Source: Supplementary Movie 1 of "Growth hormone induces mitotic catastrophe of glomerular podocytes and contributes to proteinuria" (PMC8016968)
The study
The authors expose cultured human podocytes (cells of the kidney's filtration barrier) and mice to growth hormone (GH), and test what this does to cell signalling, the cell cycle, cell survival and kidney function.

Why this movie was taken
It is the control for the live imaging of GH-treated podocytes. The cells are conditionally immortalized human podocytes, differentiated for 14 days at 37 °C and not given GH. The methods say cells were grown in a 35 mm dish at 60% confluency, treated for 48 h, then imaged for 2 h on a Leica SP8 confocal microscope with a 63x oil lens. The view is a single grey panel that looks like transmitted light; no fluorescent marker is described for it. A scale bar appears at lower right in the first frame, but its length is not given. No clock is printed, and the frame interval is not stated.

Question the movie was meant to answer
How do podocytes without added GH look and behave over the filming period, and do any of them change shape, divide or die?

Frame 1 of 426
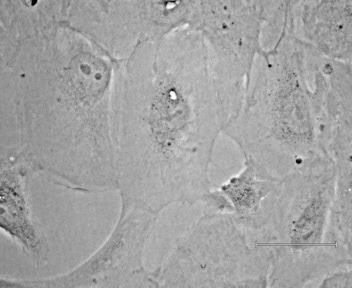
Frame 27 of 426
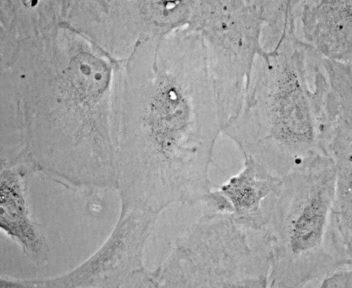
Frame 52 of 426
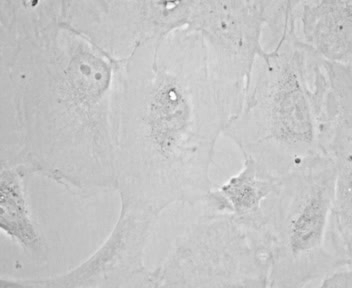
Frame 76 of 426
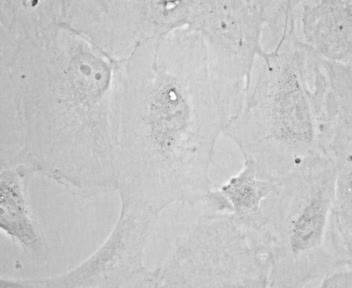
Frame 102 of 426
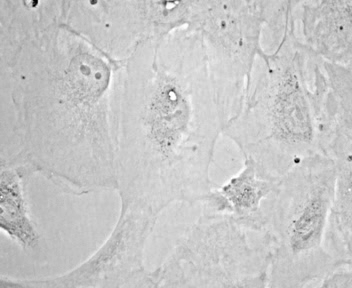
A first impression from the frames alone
Neighbouring gaps have opposite fates: the small one closes while the large one opens and a third keeps its size. Seen: the small gap starts as a broad triangular space, gains a notch on the side away from the compact cell by about 127 to 157, narrows to a lens by 302 to 352, and is a small faint oval by 402. Its visible width falls to less than half. The large gap grows as the large cell withdraws. The lower-central clear space keeps roughly its extent while its outline sharpens. The notes follow the large gap but do not report closure of the small one. Inference: lamella is still advancing or being pulled in at one site while another retracts, so the layer is redistributing tension and area as well as shrinking. The compact cell body may also be stretched or slid along the closing border.

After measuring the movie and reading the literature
One gap between kidney cells narrows, another shifts
In one film of untreated kidney podocytes, a small bare-looking space shrinks to about a quarter of its outlined size as the neighbouring cell stretches thin and moves towards it, while a nearby large space opens along its top but is covered along its right side and a third space keeps roughly its size.

In one control field of untreated podocytes, one of three smooth, probably cell-free spaces narrows strongly. The other two do not support a simple tale of opposite fates.

The limits come first. The movie is a slideshow of 16 distinct images with unknown intervals. There is no actin, membrane or force signal. My areas are unblinded hand outlines; an independent automatic outline failed even on the first image. A texture test that seemed to show the vacated ground covered by cell did not hold: once the compact cell is removed there is no ground left to test up to frame 365, and at 390 and 415 the values fit gap and lamella alike.

What is seen: the small gap's outline falls from 1428 to 380 pixels, 73%, mostly after frame 265. A 1.5-pixel tracing bias could shift these by 218 and 134 pixels. By frame 365, where the border is still crisp, the loss is already 40%. It is not closed at the end. Closing is one-sided: the left edge stays within 2 pixels and the right edge moves 26. The compact cell on that side changes from aspect ratio 1.1-1.6 to 4.2-5.0 and shifts left, at all four thresholds tried.

The traceable part of the large gap gains 25%, unevenly. Its top border withdraws by 67 pixels as the cell above retracts, but its right arc moves inward by 17. The third space changes by 12%, within bias.

Loss of focus could make the last two outlines too small, since the border is faint there. It is unlikely to explain the narrowing: the sharpness of a round dot falls only about 10% and that of a cell spot not at all. Drift does not explain it either, because width changes and some debris barely moves, although cells share some leftward motion.

The best account, at about 75%, is ordinary movement of separate cell edges in a culture set at 60% confluency. That the compact cell or its lamella covers the vacated ground is inferred. The redistribution of tension proposed by the first reader is untested.

Neither GH movie has comparable enclosed gaps, so repetition cannot be tested. The paper does not mention or plot gaps (figures). The nearest opened work shows moving edges and scratch migration in untreated podocytes (PMC8526483) and edge-dependent closure of epithelial gaps (PMC4510701). What remains is a small, unreported example in one field.

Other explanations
1. Focus or contrast hides an unmoved border (about 10% as main cause). For: image SD falls from 15 to 5-9; outline faint at 390/415; texture inconclusive; edge slope of the round dot falls from 0.49 to 0.42-0.45. Against: that fall is only about 10%, and the mid-cell spot shows none (0.469 to 0.498); at 315/365 a sharp narrower border is visible; the third space is traced in the same images. The last two areas could be too small; the narrowing by 365 does not depend on them.
2. Whole-field drift. For: mid-cell spot -17 px, round dot -18 px. Against: top-right debris +2 px, and gap width itself changes. Excluded as sole cause; shared cell movement accounts for some of the arc shift.
3. Purse-string closure (about 10%, as contributor). For: smooth lens then oval outline. Against: one-sided closure. No actin marker.
4. Mechanically coupled redistribution of tension and area, the first reader's inference (about 10%). For: right margins of the spaces all move left. Against: the opening and closing edges belong to different cells and the large gap both opens and closes. No test possible here.
5. The smooth spaces are flat lamella, not bare dish. Not excluded without a membrane label; rim polarity and lower texture in most images favour gaps, but the ranges overlap.

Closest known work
Nearest opened: PMC8526483 (passages). Same: time-lapse of untreated cultured podocytes with moving process edges, and migration into a scratch. Differs: rat interdigitating cells; no spontaneous gap areas.
PMC4510701 (passages). Same: different parts of a gap edge move differently, with backward motion where purse-string dominates. Differs: engineered gaps in confluent epithelium, with actin markers.
Not opened: PMC12527913, PMC3360763.
Left as new: only the measured contrast between three spaces in one control field, in 1 movie.

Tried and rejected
Automatic flood-fill outlines: failed even at frame 20, so not used. Row-profile minima: did not follow the gap edges reliably. Texture proof of coverage: withdrawn after removing the compact cell. Whole large-gap area: dropped, left part ambiguous. Landmark tracks that jumped or lost match: not used. Drift and focus as sole causes: see rivals.

